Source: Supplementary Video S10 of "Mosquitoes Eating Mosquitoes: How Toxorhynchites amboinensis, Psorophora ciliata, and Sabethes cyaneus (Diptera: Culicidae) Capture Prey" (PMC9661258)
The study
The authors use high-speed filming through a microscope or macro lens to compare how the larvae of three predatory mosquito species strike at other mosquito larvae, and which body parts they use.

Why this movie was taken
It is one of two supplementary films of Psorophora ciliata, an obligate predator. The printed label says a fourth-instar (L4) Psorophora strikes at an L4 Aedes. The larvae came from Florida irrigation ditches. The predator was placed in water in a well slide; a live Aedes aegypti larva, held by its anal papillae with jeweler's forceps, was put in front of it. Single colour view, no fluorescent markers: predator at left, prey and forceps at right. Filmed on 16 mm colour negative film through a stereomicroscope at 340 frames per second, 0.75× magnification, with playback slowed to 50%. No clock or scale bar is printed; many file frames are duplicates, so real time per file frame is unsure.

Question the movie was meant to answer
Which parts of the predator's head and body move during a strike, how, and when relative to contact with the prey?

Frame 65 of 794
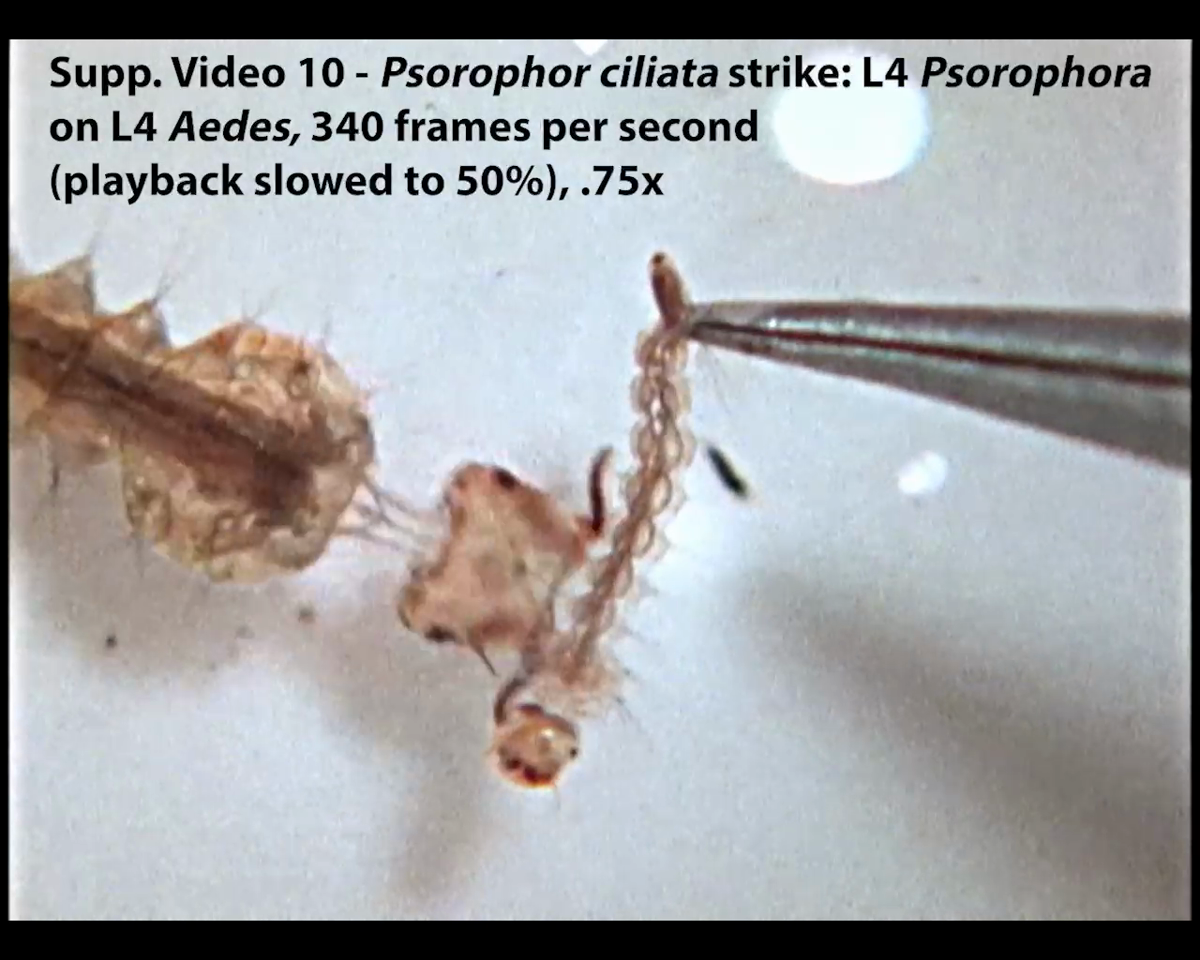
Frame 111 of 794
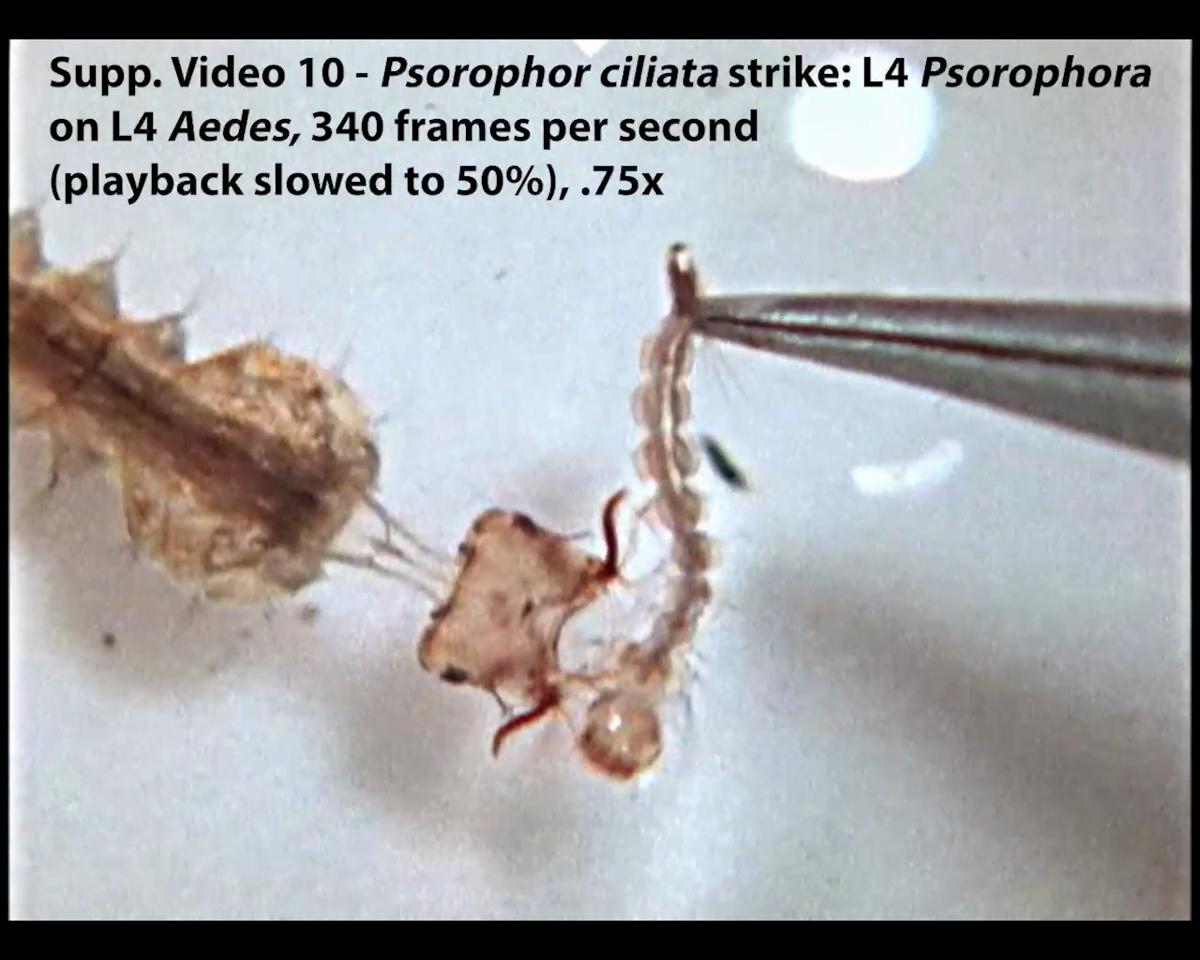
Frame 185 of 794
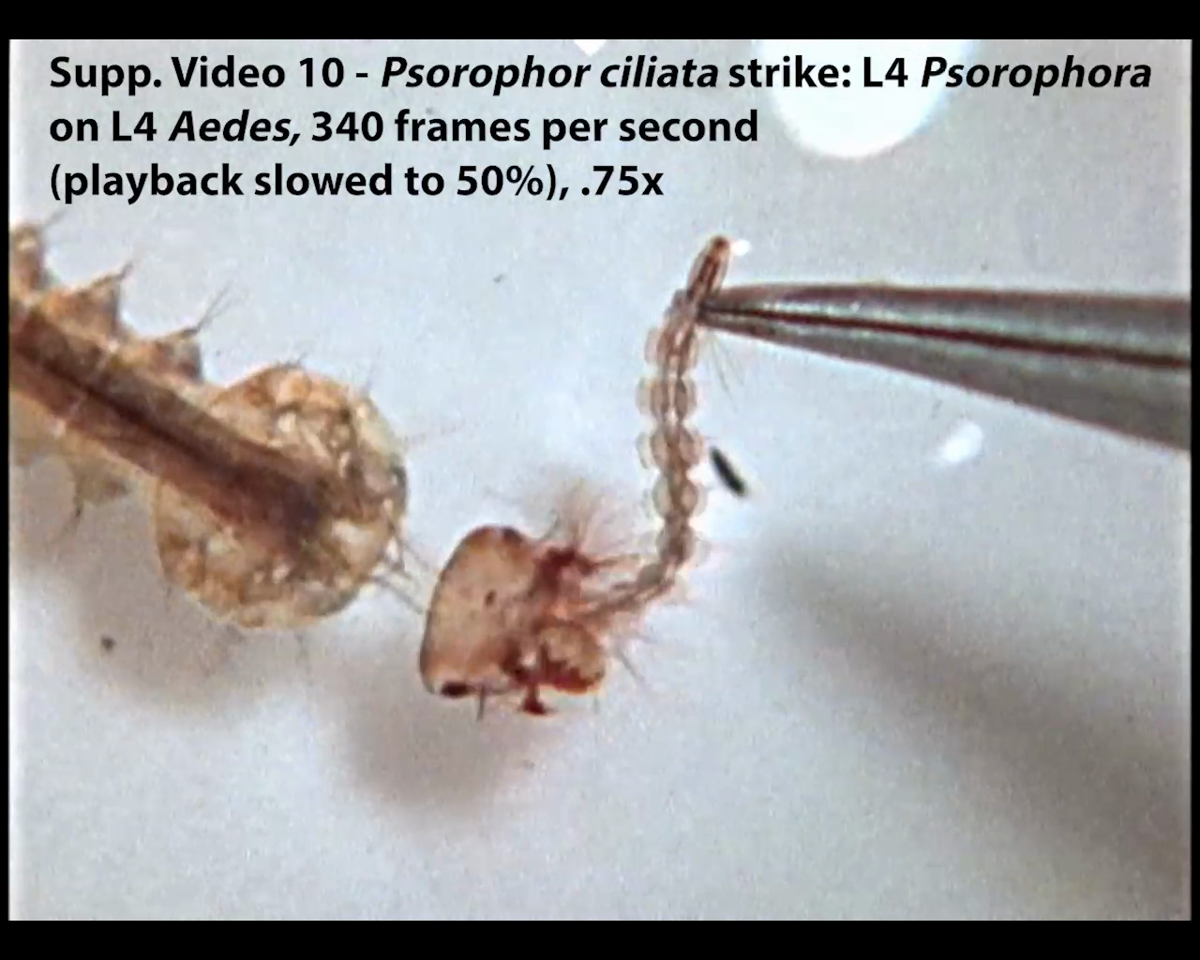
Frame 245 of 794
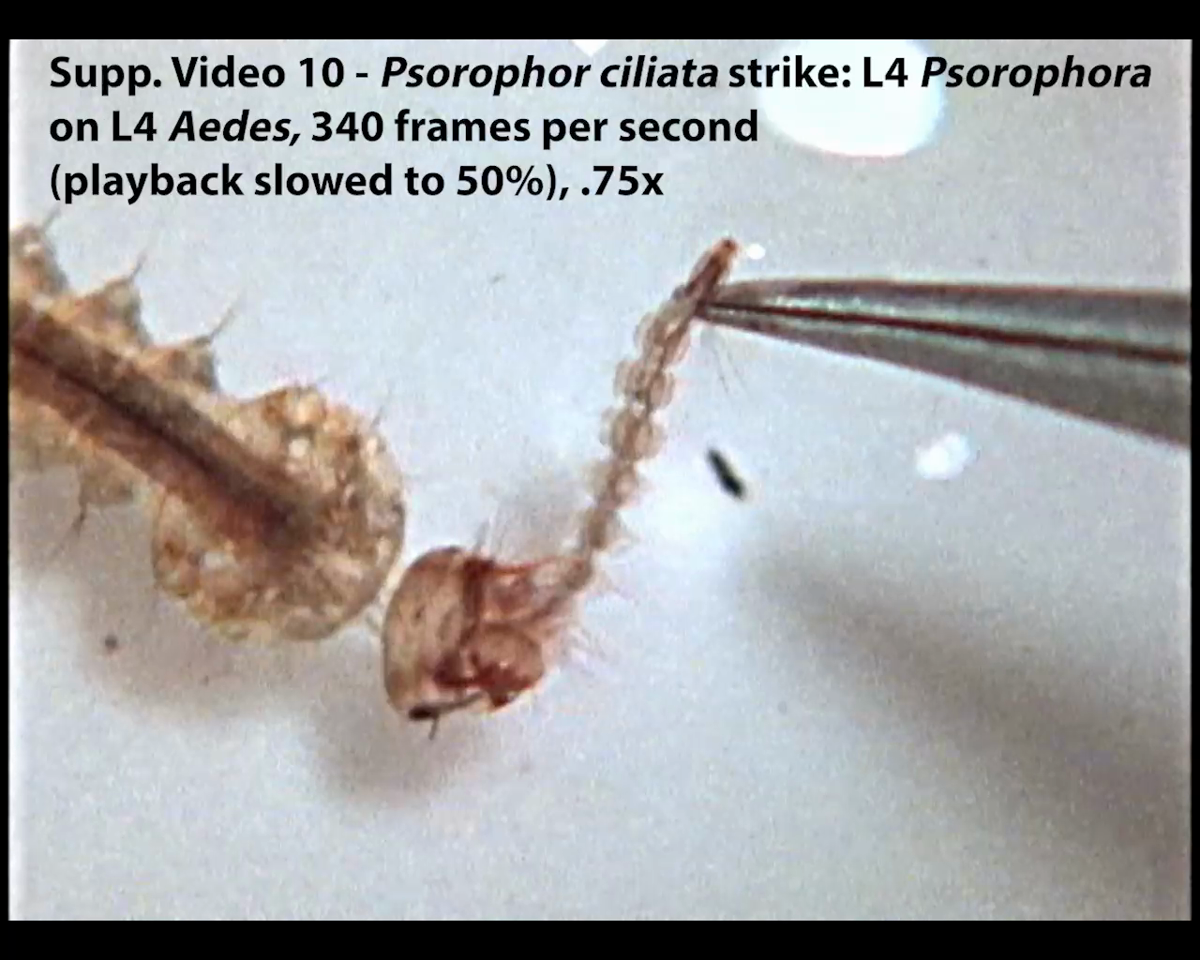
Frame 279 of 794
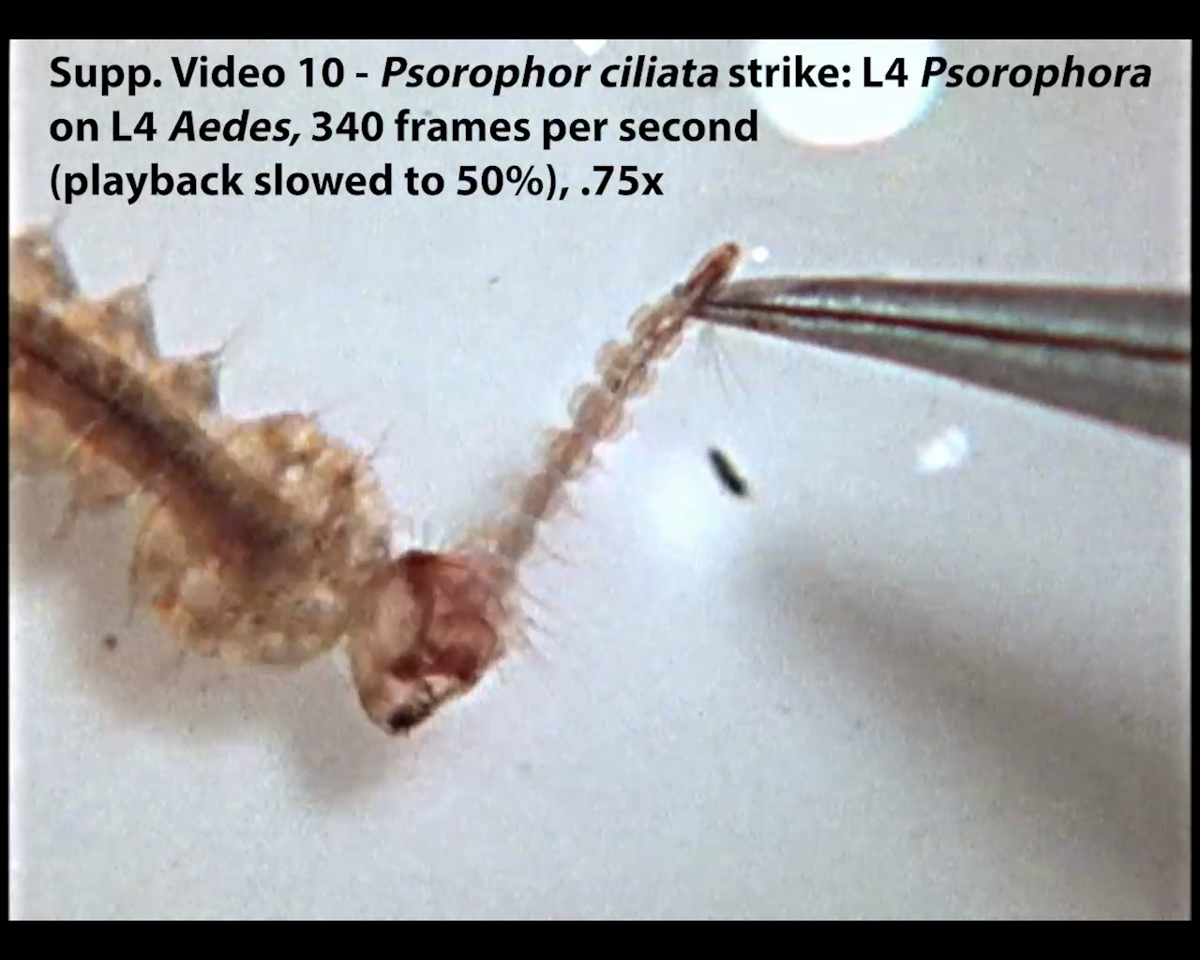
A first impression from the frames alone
Thorax rounds up at launch, stays round after the head is reseated, and becomes lobed again only later. Seen: the thorax is lobed before the strike, smoothly rounded by 65, still round when the neck gap has closed (272-340), and broader and angular by about 408-549. Inference: a simple account, in which pressure rises to extend the neck and falls to let it retract, predicts that shape should follow neck length, and it does not. Retractor muscles may pull the head in against pressure that is still raised, or hemolymph from the collapsing neck may refill the thorax before draining to the abdomen. Trunk tilt and roll are real alternatives.

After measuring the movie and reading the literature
Mosquito larva's thorax is round as head returns
In both of two filmed strikes by a predatory mosquito larva, the thorax looked about as round as before the strike, or rounder, when the shot-out head touched it again, and less round later; tilt of the body and the head covering the thorax may explain the later change.

What cannot be settled comes first. No film shows pressure or volume, tilt was not measured in S9, and there are only two Psorophora strikes, each seen from one side. Two parts of the first reading failed: the whole outline does not round up at launch in either film, and the S10 side walls do not become lobed again late. The late thorax is also narrower, not broader (252 to 236 px).

What is seen is narrower. A larva shoots its head out on a stretched neck and pulls it back. In 2 of 2 strikes the thorax, when the head touches it again, is not less circular than before the strike within error: S10 0.038-0.046 against 0.034-0.039, S9 0.052 against 0.069. S10 is most circular earlier, during retraction (0.0195, frame 205). Its side walls smooth at extension (0.032 to 0.0185), though they partly roughen again at frames 91-160 (0.028-0.031). Later the whole outline is less circular in both: S10 0.111 at frame 549, S9 0.085 at 610 and 0.143 at 1045.

That late change is confounded. The trace then follows the back of the head, which hides or dents the thorax front; this also lowers measured area. S10 side-wall radius, away from the head, falls only about 4% below rest. In the same frames dorsal tuft spacing drops from 92-104 to 72-78 px, the trunk axis swings back about 20 degrees, and both eyes come into view, signs of tilt, roll or abdominal contraction. A closed gap at frames 273-341 is light contact, not a seated head, so shape may follow head position after all.

Fluid returning from the neck remains possible. S9 area dips at extension and exceeds rest by about 8% as the neck closes, but that is about two jitter SDs, S10 shows no dip at frame 65, and S9 is not rounder when largest (frame 286). I give posture and head contact 60%, fluid return 25%, retraction against raised pressure 10%, artefact alone 5%.

The source paper, the nearest work opened, infers pressure from abdominal compression and does not describe thorax shape in the passages read. Figure 6f shows the rounded thorax without comment; Figure 7 draws it constant; Figures 5 and 8 do not address it. Six searches found no report. Chaoborus appendages driven by hemolymph and beetle thorax-abdomen pressure differences are the nearest other results. What is left as new is a thorax outline over time in two strikes, cause unknown. Two-view filming would decide it.

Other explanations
1. Hemolymph from the collapsing neck refills the thorax and leaves later, about 25%. For: S9 area 30.8k at rest, 29.1k (f211), 29.9k (f235), 31.9k (f259), 33.2k/32.7k as the neck closes (f286/304), 32.0k/32.1k (f322/349), 27.1k (f610), 25.7k (f1045), each about +/-0.8k; S10 side-wall radius peaks at f161-204. Against: S10 hand area does not fall at full extension (49.7k, f65) or rise above rest clearly (50.4k, f205); the S9 overshoot of about 8% is about 2 combined jitter SD; S9 at f286 is largest but not rounder (0.077); late areas fall below rest in both, partly because the head hides the front. Pressure and volume: untested.
2. Retractors pull the head in against raised pressure, about 10%. For: pale streaks converge on the head base from f385, identity unknown. Against: S9 is not rounder at peak extension; pressure untested.
3. Tracing or film artefact alone, about 5%. Exposure blends occur at f47-61; gut contrast changes little (4.5-6.1); the S10 late change exceeds jitter several-fold, though jitter does not include bias from where the head-side edge is drawn.

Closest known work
Nearest, opened: PMC9661258, same strike, pressure inferred from abdominal compression; left as new is only the thorax outline over time, in 2 strikes. PMC6430396 (passages opened): Chaoborus larvae spread strike appendages by hemolymph pressure and return in about 270 ms; no thorax outline or propelled neck in those passages. PMC6465363 (passages opened): thorax and abdomen pressure can differ in a beetle, and the gut may shift between segments; possibility only. PMC11177778 (listing only, not opened): general soft-skeleton theory. Linley 1990 is cited by the source paper for internal pressure in Toxorhynchites; not read.

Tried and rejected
Colour masks failed on the ventral side because of shadow; hand outlines with jitter and a radial-gradient rim (some head-side and ventral errors) were used instead. Loss of focus: small. S10 tuft spacing rose from 93 to 97-104 px at extension, opposite to the paper's 20% compression; my landmarks may mark other segments. Tests needed but not run: S9 tuft spacing or head length as a tilt control, S9 automatic side walls, blind or repeat tracing. Not possible from these films: volume from two views, pressure. Toxorhynchites as a cross-species test was unreadable.

